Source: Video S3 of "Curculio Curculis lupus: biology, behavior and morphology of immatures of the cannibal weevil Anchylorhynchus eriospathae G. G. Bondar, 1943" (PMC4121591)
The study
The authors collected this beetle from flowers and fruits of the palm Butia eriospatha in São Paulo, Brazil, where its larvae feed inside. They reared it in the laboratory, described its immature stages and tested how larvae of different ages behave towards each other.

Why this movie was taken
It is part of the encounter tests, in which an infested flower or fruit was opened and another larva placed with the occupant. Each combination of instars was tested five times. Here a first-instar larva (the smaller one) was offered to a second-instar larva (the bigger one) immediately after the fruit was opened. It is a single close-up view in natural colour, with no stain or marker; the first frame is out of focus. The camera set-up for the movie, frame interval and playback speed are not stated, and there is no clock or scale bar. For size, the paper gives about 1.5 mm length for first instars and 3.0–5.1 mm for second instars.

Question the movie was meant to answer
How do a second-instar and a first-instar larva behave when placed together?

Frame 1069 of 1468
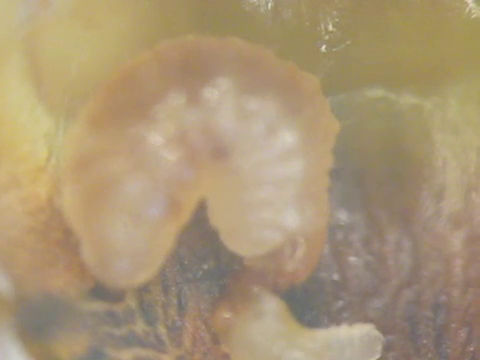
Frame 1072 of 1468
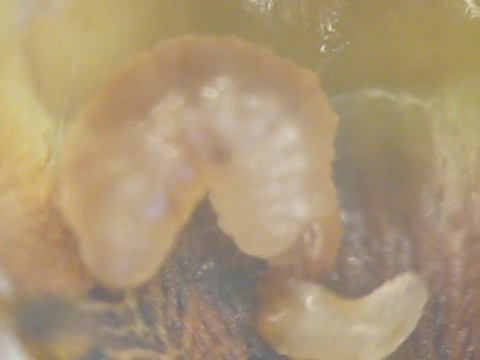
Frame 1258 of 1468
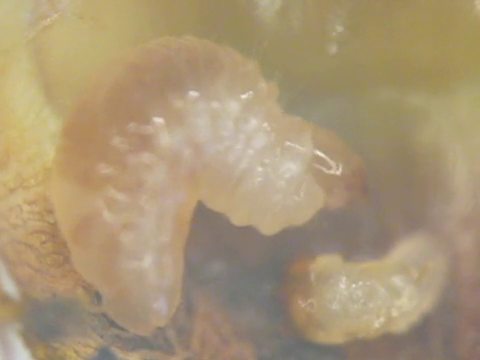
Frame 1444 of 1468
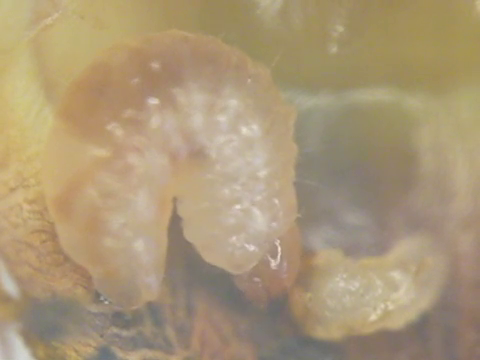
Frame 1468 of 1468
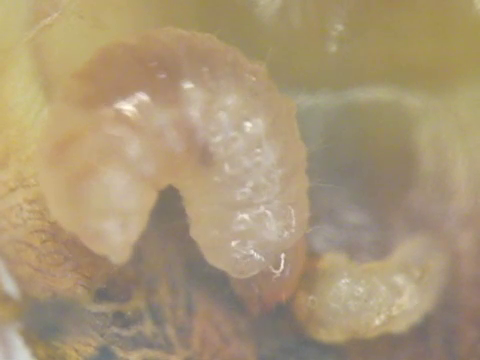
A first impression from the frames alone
The attack ends without obvious consumption, although the body lies within reach of the jaws. Seen: after the second release, near 1156, the larger larva touches the body several times but does not drag or visibly eat it, and its mouthparts mostly face plant tissue. Inference: the attack may serve to remove a rival rather than to feed. The caption of the companion movie of two first instars describes consumption, so eating might depend on instar or occasion. Fluid uptake during the long hold remains possible.

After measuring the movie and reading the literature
A weevil larva lets go of its victim
In one film, an older weevil larva holds a younger one in its jaws and then leaves the whole-looking body beside it for the last fifth of the clip, which does not show that it was not eating, because the authors report that such victims are consumed.

What is missing comes first: this clip cannot show whether the larger larva was feeding or why it let go. Swallowing is not resolved, and the film stops before the victim's fate is known. Everything below rests on one encounter in one movie.

A second-instar palm weevil larva was filmed with a first instar placed in its opened fruit. The first reader saw that it finally lets go without visibly eating, and suggested that the attack removes a rival more than it feeds.

The late behaviour is real. The attacker releases the victim at about frames 979-1042, takes it again by the front end, and releases it near 1147-1156. The two move together during the second hold and largely not afterwards. The body then lies almost still to the end. A synthetic 12-pixel bite would have stood out; a 6-pixel bite would not after frame 1435. None of at least six later visits of the head leads to visible eating, though in two the mouthparts are at the victim's head. The stated interval, from frame 985, also includes the second hold, in which the victim is dragged; hence 'partly confirmed'.

Some measurements go against heavy feeding. The victim's hand-traced outline did not shrink: 11,214 square pixels at frame 841 and 11,170 at 1468, with about 400 of tracing error. Pose, and the lack of a known case of shrinkage, make this a weak test. The attacker did not resume after the second release.

Even so, killing without eating is not supported. The paper says that second instars 'attacked and consumed' first instars, and this movie's own caption says that the bigger larva is consuming the smaller one. The contrast drawn with the first-instar movie is therefore mistaken, since both captions report consumption. In that companion movie, sampled stills show both bodies whole throughout, so a whole-looking body is poor evidence against feeding. The attacker had resumed after its first release. Figure 9D shows another victim with a dark gap-like mark, perhaps a wound, and second-instar mandibles are triangular (Fig. 4).

A temporary pause is the best account (about 60%), resting largely on the authors' word; a lasting disturbance, partial feeding, and killing without eating (about 10%) remain possible. The last idea is already alleged for another palm weevil, Revena rubiginosa, cited in the paper, and the authors leave the role of cannibalism in nutrition open. Only the description of two releases in one clip is left as new. Interest is low.

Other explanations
(a) Lasting stop caused by opening the fruit, light or a disrupted gallery. For: filmed immediately after opening. Against: nothing separates it from a pause. About 17%. (b) Partial or fluid feeding, then satiation. For: long holds at the front end. Against: outline area unchanged, 11,214 to 11,170 px2, though small volumes would be missed. About 13%. (c) Killing to remove a rival, with little eating. For: whole body left within reach for about 300 frames, 0 of 6 visits led to eating, no shrinkage. Against: the authors report consumption by second instars. About 10%. (d) Focus or viewing side hides a wound: cannot make the release, but can hide small losses; a contributor to any of these.

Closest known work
Nearest opened: PMC4121591, the source. Same: second instar attacks and kills a first instar. Differs: it states consumption and does not mention the two releases. What is left as new is only the description of those releases in 1 clip. It cites Alves-Costa & Knogge 2005 on Revena rubiginosa (not opened, not found open), whose first instars kill rivals but 'allegedly do not consume' them, so the killing-without-eating idea is not new. Seen only as abstract openings, not opened: PMC8303820 (mosquito larvae, benefits of cannibalism) and PMC5037748 (Helicoverpa, cannibalism reduced growth).

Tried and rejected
First size comparison by midline: one line misplaced, dropped. Replaced by hand outlines: no shrinkage, which goes against heavy feeding during frames 841-1468 but has no positive case and cannot detect small losses. Splice at 1069-1072: rejected. S2 as a positive case for visible consumption: failed, no loss visible in sampled stills. Mandible rhythm: not resolvable. Searches for contest killing in seed beetles, parasitoid rivals, grain weevils, surplus killing and herbivore cannibalism gave no closer case.

